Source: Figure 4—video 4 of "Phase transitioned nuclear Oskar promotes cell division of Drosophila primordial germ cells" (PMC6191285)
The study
Oskar is the protein that organises germ granules in the fly embryo. The authors examine the physical properties and function of Oskar-containing granules in embryos and in cultured cells.

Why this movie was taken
It is part of testing how Oskar behaves within and between nuclear granules. Live Drosophila S2R+ cells were transfected with Short Oskar tagged with Dendra2, a fluorescent protein that is converted from green to red by light. Three granules within one nucleus were photoconverted with a strong pulse of 488 nm laser light (at 5 s in the matching figure); which three is not marked in the frames supplied. Images were taken every second with 561 nm illumination on a laser scanning confocal microscope, so the signal is red-form Dendra2:Osk. Left: raw grayscale. Right: the same field pseudo-coloured by intensity (blue low, red to white high; colour bar 0 to 1977). The printed clock runs from 0 to 59 s. No scale bar is shown.

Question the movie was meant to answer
After some granules are photoconverted, how does the red signal in those granules and in the others in the same nucleus behave over time?

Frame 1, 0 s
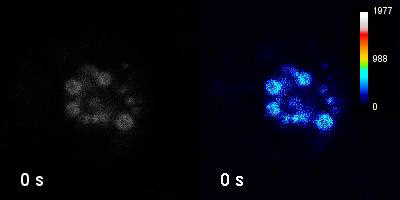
Short Oskar, the isoform that organises germ granules in the fly embryo, is expressed here in a cultured cell that is not a germ cell, and it has gathered into several separate granules inside one nucleus. In embryos, Oskar recruits partners such as Vasa and germline mRNAs, and the nuclei of the germ cell precursors also contain granules. Condensates of this kind are generally held together by many weak contacts, so their molecules may move about inside them and exchange with a dilute pool in the nucleoplasm, or may be locked in place. Photoconversion can tell these apart: it marks the Oskar in chosen granules, and the marked molecules can then be followed as they stay, leave or arrive elsewhere.

The pulse has not yet been given. Four large, rounded granules and a string of smaller, partly adjoining ones lie around a dimmer interior, with fainter bodies among them. Rounded outlines fit a liquid-like material but do not prove it. All the larger granules already carry a low, similar converted signal, well under half of the scale, probably from Dendra2 converted during earlier light exposure. This sets the baseline. The weak signal between granules may be soluble Oskar or out-of-focus granules.

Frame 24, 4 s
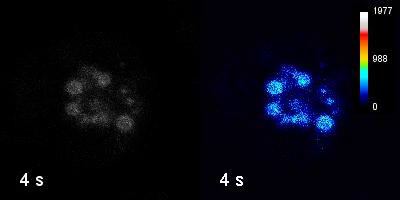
The Oskar granules are in a steady state before the pulse: over these four seconds each large granule keeps its rounded outline, its neighbours and about the same low converted signal, and none visibly fuses, splits or dissolves. The speckle inside them and the changing texture of the adjoining smaller granules are no larger than the flicker between neighbouring frames, so they are not evidence of Oskar moving.

This steadiness does not mean that the molecules are fixed. If converted Oskar left and entered every granule at equal rates, the signal would look just as constant, because similar amounts of marked protein are already spread across all the granules. Only an imbalance between granules can expose exchange, which is what the pulse should create. The interval also shows that the 561 nm imaging light causes no obvious bleaching or conversion over this short time, so a sudden rise at the pulse can be credited to it.

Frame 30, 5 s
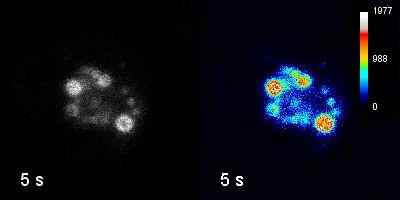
The pulse has now marked Oskar in three of the four large granules: two neighbours on one side of the nucleus and one across from them. Their converted signal jumps within one second to about half of the scale or more, while their outlines and positions barely change. So fast a rise without growth means that Dendra2 already on resident Oskar was switched, not that protein was added. The lone granule and the larger of the two neighbours nearly triple, so they are almost certainly targets. The smaller neighbour only about doubles, while a small body adjoining it rises rather more in proportion, so it is probably the third target but less surely.

The fourth large granule gains about half its earlier signal, the string of smaller ones rather less, and the nucleoplasm near the targets about doubles. Stray 488 nm light could have converted Oskar there directly, or mobile marked molecules could already have spread through the nucleoplasm. One frame cannot separate these: continued gain in unmarked granules as the targets lose signal would favour exchange.

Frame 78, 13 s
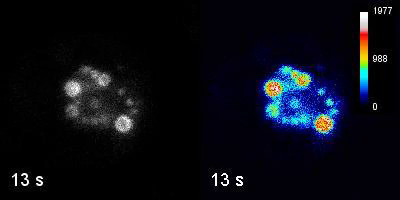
The unmarked granules now seem to be taking up converted Oskar, although slowly. The fourth large granule, next to one of the targets, brightens modestly over these eight seconds, with flicker. The small granules across the nucleus and the faint body in its interior also stand out a little more clearly from the nucleoplasm. Stray light would have converted Oskar only during the pulse, so a later gain favours marked molecules travelling through the nucleoplasm and being captured by other granules. A slight focus shift could also sharpen the small bodies, so the evidence is still tentative.

The three targets keep most of their signal and their rounded outlines. Any loss is close to the flicker, so most of their Oskar has stayed or is leaving slowly. A small loss from such bright granules could still supply a visible gain in dim ones. None of the large granules fuses or visibly passes material by direct contact, so soluble Oskar is the likelier carrier.

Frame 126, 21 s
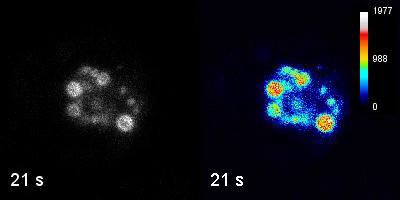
Converted Oskar seems to keep moving slowly from marked material to unmarked granules, so the imbalance made by the pulse is shrinking. The fourth large granule gains roughly another tenth over these eight seconds, the middle of the string brightens by about a fifth, and one small granule across the nucleus gains as well. The larger of the two neighbouring targets, which lies next to the fourth granule, slips by a few percent, continuing a slow fall since the pulse. The lone target holds its signal. The total converted signal in this plane also stays level, so bleaching is not draining it, and the combination of gain, loss and constant total strengthens the case for exchange.

The smallest target does not change at all. It was marked less strongly than the others, so marked Oskar may already be arriving there about as fast as it leaves. The nucleoplasm stays dim, as expected if few Oskar molecules are in transit and granules recapture them readily. The granules do not fuse, and they keep their arrangement apart from a slight shift, so Oskar can probably turn over while the granules persist.

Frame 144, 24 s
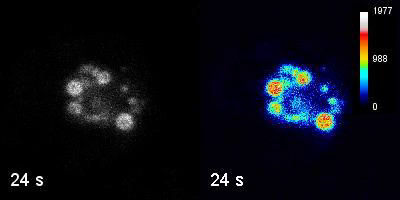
The fourth Oskar granule gains a little more converted protein over these three seconds, by several percent, which is only just outside its flicker. Neither of the two neighbouring targets changes, and the lone target, level since the pulse, ends slightly lower. The granules keep their outlines but begin to shift together by a small fraction of a granule's width, as if the nucleus or cell were drifting, so a small change of focus could contribute to both the gain and the dip.

Any exchange is therefore slow compared with three seconds. A free protein usually crosses a nucleus within seconds, so the time of travel is unlikely to be the limit. In theory, exchange of a condensate can be limited by the supply from the dilute pool, by mixing inside it or by its interface (PMC11424094). Here either slow release from many weak contacts or the small amount of Oskar free in the dim nucleoplasm could set the pace. The targets were marked throughout, so their evenness says nothing about mixing inside them.

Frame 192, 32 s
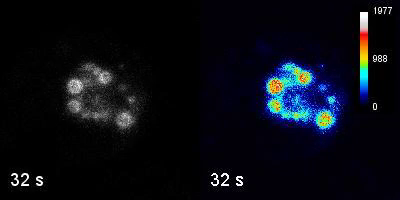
The marked Oskar granules now behave in three ways. The target that lies alone across the nucleus loses about a fifth of its signal over these eight seconds. The larger of the two neighbouring targets falls more gently, by about 6%, as it has done since the pulse, and the smallest target stays level. The unmarked fourth granule rises a little and then levels off, while the string beside it gains slightly, as expected if they capture molecules released elsewhere.

The lone target's sudden decline needs caution. It held steady for nearly 20 s after the pulse and began to fall as the shared drift set in; its edge has softened, while the edges of the other large granules stay sharp. The small unmarked granules on its side also dim, and one nearly disappears, which exchange from brighter granules would not predict. That side of the nucleus has probably tilted or moved out of focus, so much of this loss may not be release. The slow fall of the larger neighbouring target and the rise of the fourth granule both began before the drift, so they remain the better indicators.

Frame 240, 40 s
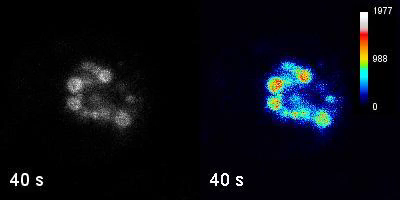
The lone target's converted Oskar keeps falling, drops below the unmarked fourth granule early in this interval and ends clearly dimmer. Exchange should bring granules toward a common marked fraction, and these two began with similar signals, so a crossing is hard to explain by release alone. Its edge softens further and the small granules on that side fade too, one almost merging with the nucleoplasm. This strengthens the suspicion that this region is leaving the focal plane, with release perhaps adding to the loss.

On the better-focused side the imbalance is still shrinking. The larger of the two neighbouring targets loses several percent, mostly at the end, the smallest holds within its flicker, and the fourth granule keeps its gain and adds little. The middle of the string keeps its earlier gain, while its end nearest the lone target brightens briefly and then falls partly back, which looks more like changing focus than capture. The granules stay separate and rounded while drifting together, so any turnover happens without fusion or dissolution.

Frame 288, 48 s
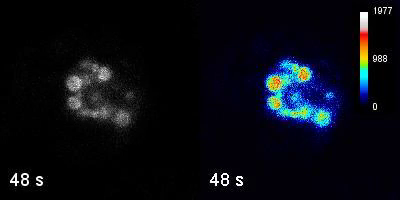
Converted Oskar redistributes little between the two neighbouring targets and the fourth granule over these eight seconds, and all three hold their level within the flicker. Compared with its own signal before the pulse, each now carries about 2.2 to 2.4 times as much, although the pulse raised the larger target about threefold and the fourth granule only about one and a half times. The granules have thus come close to a common marked fraction, as exchange through a shared pool would predict. At such a balance the signal stands still even while molecules keep leaving and arriving, so the present standstill does not show that Oskar is held in place.

The lone target is the exception: it dims a little more, its edge grows more blurred and it lies further below the fourth granule. The small granule on its side also fades, which again fits a local focus change. The nearby end of the string brightens, after a dip, so the whole region is not simply sinking out of view. That string could be capturing Oskar released by the target, but its small bodies may also be shifting into focus. The granules themselves stay separate and rounded.

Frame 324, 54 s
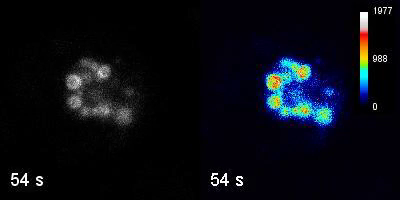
Converted Oskar stays close to balance among the better-focused granules. Neither neighbouring target changes beyond flicker over these six seconds, and the fourth granule holds its gain. Continued equal exchange and true retention would look the same here, so the plateau alone cannot tell which applies.

The clearest change is in the string: its end nearest the lone target brightens and becomes a more distinct, rounded body, now at least as bright as that target. It could be capturing Oskar from its neighbour, or its small bodies could be gathering together. However, the lone target holds its low level while its edge blurs further, so it shows no matching loss, and the small granule on its side fades. Together with the shared drift, this suggests a slight tilt or focus change, so the string's gain is weak evidence for transfer. No large granules fuse.

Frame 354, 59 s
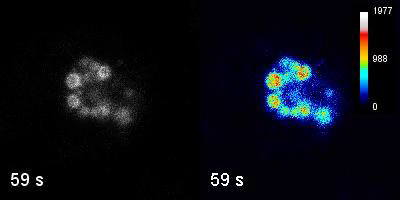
Converted Oskar stays distributed much as before over these last five seconds, with the granules still separate and rounded. The two neighbouring targets and the fourth granule vary only within flicker. The string's end falls and rises without further net gain, which weakens the case for steady uptake there. The lone target is slightly dimmer and still blurred, consistent with focus change, release or both.

Over the whole movie, the larger neighbouring target has lost about a quarter of its signal after the pulse, the fourth granule has gained over 40%, and the smallest target has not changed. All three end at about 2.2 to 2.3 times their signal before the pulse. Such convergence, without fusion, favours exchange of Oskar through the nucleoplasm over tens of seconds. It also suggests that much of the Oskar in these granules can exchange, because a large locked fraction would have left the target well above its neighbour. The smallest target probably looks static because it was marked near the shared level from the start. Uneven focus prevents a reliable exchange rate.

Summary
Short Oskar gathers into separate granules inside the nucleus of this cultured cell. Weak contacts probably hold its molecules together, while some leave, cross the nucleoplasm and are captured by other granules. Until 4 s, four large granules and a string of smaller ones carry similar, low converted signal. At 5 s the pulse switches Dendra2 on Oskar already resident in the granules: the lone granule and the larger of two neighbours nearly triple, the smaller neighbour, probably the third target, about doubles, and weaker signal rises elsewhere through stray light or very fast spread. From 5 to about 27 s, the unmarked fourth granule steadily gains converted Oskar and then levels off, while the larger neighbouring target falls slowly and the smallest stays level. The lone target holds until about 22 s, then falls by almost half, but it blurs and small bodies near it fade as the nucleus drifts, so much of this is probably focus change. By 59 s, the two neighbouring targets and the fourth granule have reached nearly the same gain over their signal before the pulse. The large granules never fuse, so Oskar probably turns over while the granules persist.

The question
The movie largely answers it for the granules that stay in focus. The larger neighbouring target declines by about a quarter between 5 and 59 s, the smallest target stays level, and the fourth granule gains over 40%, with a time constant of roughly 16 s. These three start at about 3.0, 2.2 and 1.5 times their signal before the pulse and end at 2.2 to 2.3 times. The converted total in the plane is steady until about 20 s, while the fourth granule gains, so bleaching and stray light do not explain the change. This convergence without fusion favours exchange through the nucleoplasm over tens of seconds, and suggests that much of the Oskar is exchangeable. In a companion movie, a bleached granule in another S2R+ nucleus partly recovers within a minute while its neighbours dim, which agrees. The lone target's loss and the late gain at the string's end coincide with drift and blurring and are weak evidence, so a reliable rate or mobile fraction cannot be given. Mixing within granules is not tested, because whole granules were marked.

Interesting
1. The string's small granules adjoin for a minute without clearly merging into one body. Oskar granules might resist fusion through a gel-like material or surface layer, or be held apart by chromatin. Confidence is low, because they may lie at different depths and companion movies follow granules that do or do not fuse over many minutes, so one minute is short. Fast 3D imaging and half-granule photoconversion could test this.

2. The smallest target never loses signal, although both its neighbour and the exchange elsewhere suggest that Oskar is moving. It was marked near the level on which the other granules converge, so arrival and loss may balance from the start. Confidence is moderate, because it is one granule and its status as a target is not marked. Bleaching it after the plateau, and watching whether marked Oskar returns from its neighbours, would test this.

3. The larger granules lie around a dimmer interior throughout. Oskar may condense preferentially near the nuclear edge, or be excluded from a nucleolus or dense chromatin. The arrangement is clear in this plane, but its cause is a guess. Labelling lamin, nucleoli and DNA in many nuclei would test it.

